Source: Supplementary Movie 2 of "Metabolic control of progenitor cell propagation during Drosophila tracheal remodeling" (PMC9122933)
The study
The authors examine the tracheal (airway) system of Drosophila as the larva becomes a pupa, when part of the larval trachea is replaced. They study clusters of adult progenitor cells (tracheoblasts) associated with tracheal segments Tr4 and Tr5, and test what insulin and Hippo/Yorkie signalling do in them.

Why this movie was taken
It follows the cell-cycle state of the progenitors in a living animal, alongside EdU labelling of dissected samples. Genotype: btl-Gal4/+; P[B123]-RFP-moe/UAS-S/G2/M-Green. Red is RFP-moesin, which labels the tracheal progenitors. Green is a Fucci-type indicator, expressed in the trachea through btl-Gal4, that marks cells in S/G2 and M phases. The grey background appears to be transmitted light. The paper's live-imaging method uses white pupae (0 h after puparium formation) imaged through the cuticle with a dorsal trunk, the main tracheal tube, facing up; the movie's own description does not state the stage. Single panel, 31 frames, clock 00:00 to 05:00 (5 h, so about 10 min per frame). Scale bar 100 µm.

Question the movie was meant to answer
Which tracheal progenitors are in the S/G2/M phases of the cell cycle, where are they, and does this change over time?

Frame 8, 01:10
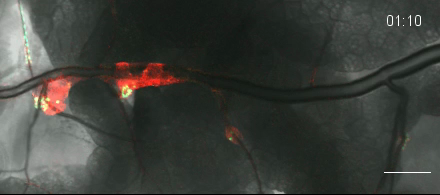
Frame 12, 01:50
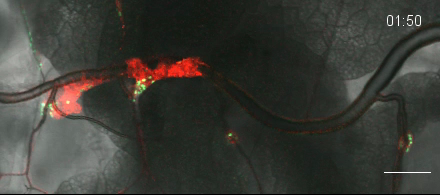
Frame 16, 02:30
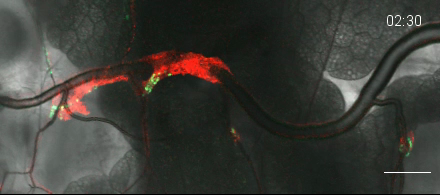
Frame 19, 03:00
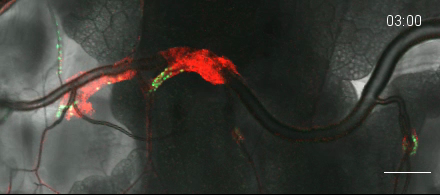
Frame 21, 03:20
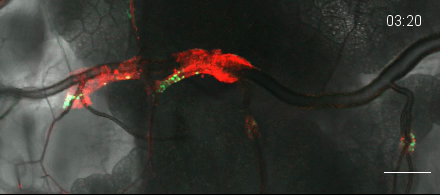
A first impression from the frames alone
Closely spaced S/G2/M-marked cells in single file along dorsal branches, away from the RFP-rich clusters. Seen: a row of marked spots runs along the anterior dorsal branch whenever it is in focus (01:10, 01:40, 03:00, 04:00, 04:30). Spacing is roughly 10-20 µm, with little RFP-moesin. The next dorsal branch carries fewer spots, and the one farther posterior shows no clear row. Established: a few cells build each embryonic dorsal branch, and most larval tracheal cells grow by endoreplication; some differentiated larval tracheal cells are known to re-enter mitosis during remodeling. Inference: such close spacing over a stretched larval branch suggests these cells have already multiplied or are a separate progenitor pool. An anterior-to-posterior gradient may set which branches are rebuilt. Endocycling cells in S or G phase could also be marked, but spacing would then be wider.

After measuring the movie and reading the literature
Cycling-marked cells line a front dorsal airway branch
In one fly whose airway is being rebuilt, a row of small, closely packed cells on a dorsal side branch, outside the known progenitor clusters, carries a marker of cells that have begun or finished copying their DNA, which fits dorsal branch cells already described as dividing precursors.

First, what could not be tested: DNA content, EdU, phospho-histone H3 or division in the dorsal branches, and repetition of the marking, since 0 of 3 other movies carries the reporter. Everything below rests on one animal.

The fly's larval airway has a main trunk with side branches. The source paper follows two progenitor clusters, at Tr4 and Tr5, and uses this movie to show that proliferative cells sit in the niche. The first reader noticed green spots elsewhere, along dorsal branches.

The spots are real. On the Tr4-side branch, 4-9 discrete spots were resolved in 8 of 8 frames profiled between 01:10 and 04:30 (frames picked for visibility), riding on the tube as the animal moves. Median spacing is 12-16 µm. Widths match green nuclei in the clusters, though at 3-4 pixels this is a coarse comparison without a polyploid reference. The Tr5-side branch shows only 1-3, larger, spots in the stretch in frame. No row was seen on the Tr6-side branch in the 12 frames viewed, but my line-profile test there also missed a visible Tr5 spot, and confocal depth is unknown. A front-to-back gradient is therefore suggested, not shown.

What are these cells? Small, closely set nuclei favour dividing-type tracheoblasts over large endocycling larval cells. Division itself is unseen, and multiplication is inferred from spacing. The marker cannot separate S phase from a held G2; cluster EdU falls by 150 min while green lasts for hours, which points to G2. The progenitor label RFP-moesin is on dorsal branches in two other movies, but on posterior ones too, so it does not support a front-only pool.

The source passages, Figs 1 and 3 and the supplements searched mention dorsal branches only as anatomy. Yet the biology is largely ordinary. A 2024 atlas states that dorsal branch cells and progenitors are the multipotent tracheoblasts and are actively proliferating, and that forcing trunk identity gives branch cells large, distanced nuclei like polyploid trunk cells. In Tr2, repopulation of the dorsal branch from 8 large cells is described, and G2 pausing is known in the Tr2 trunk. The 2008 work the atlas cites for multipotency was not opened and may name these segments.

So the observation is confirmed and the reading partly supported: a live view of a known kind of cell. What remains unreported in what I could read is the possible difference between Tr4/Tr5 and Tr6. DAPI, EdU and pH3 in dorsal branches of Tr3-Tr8 at 0-5 h APF, at equal imaging depth and in several animals, would settle it.

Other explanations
(1) Larval cells endocycling: about 20%. For: larval trunk cells of Tr3-Tr9 are polyploid, Geminin-type markers can oscillate in endocycles (general knowledge), and the Tr5 spots look larger. Against: row spots are no wider than cluster nuclei and are closely set. (2) Non-tracheal nuclei, bleed-through or bright-field tint: about 5%. Against: btl-driven reporter, discrete spots on the tube over hours, low flanks. (3) Motion copies within a stack: about 5%. Channels are offset in frame 11, but similar spacing recurs in frames 18, 19, 27 and 28. Compatible with the main reading: long G2 arrest, as in Tr2 trunk tracheoblasts, about 30%. Separate question: the front-to-back difference is only focus, depth or field of view, about 50%.

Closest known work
Nearest: PMC10917797 (opened; passages read; its Supplementary Fig. 3 not seen): DB cells and progenitors are the multipotent tracheoblasts and in active proliferation. Same: dorsal branch cells as proliferating tracheoblasts. Differs: no Fucci or S/G2 match, and no Tr4/Tr5/Tr6 comparison in the passages read. Left as new: a live view of S/G2/M marking in one Tr4-side branch over about 3 h, and an untested segmental difference. PMC4718809 (opened): Tr2 dorsal branch starts with 8 large cells and is repopulated by division in L3; described as unique to Tr2. PMC5953539 (opened): Tr2 trunk tracheoblasts pause in G2. PMC7050688 (opened): Tr4/Tr5 spiracular tracheoblasts proliferate; endoreplication in differentiated zone 1 cells. PMC10549192 (opened): trunk cells of Tr3-Tr9 polyploid. PMC4778947 (opened): Tr2 trunk progenitors. PMC12148326 (searched, no match). Weaver and Krasnow 2008, cited by the atlas, was not opened and may already report these segments; PMC2504775 and PMC3966907 are not in the open collection.

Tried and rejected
The local-maximum detector over the upper field finds the row but also many false edges along the red clusters, so it was not used for counts. Fixed-line profiles on Tr6 found nothing but partly failed on visible Tr5 and Tr4 spots, so they are not relied on. End fading was not read as exit from the cycle, because focus and position vary. RFP as a marker of front branches only was dropped: Movies 1 and 3 show red on more posterior dorsal branches too. No nucleus was tracked for division: the row drops in and out of view.

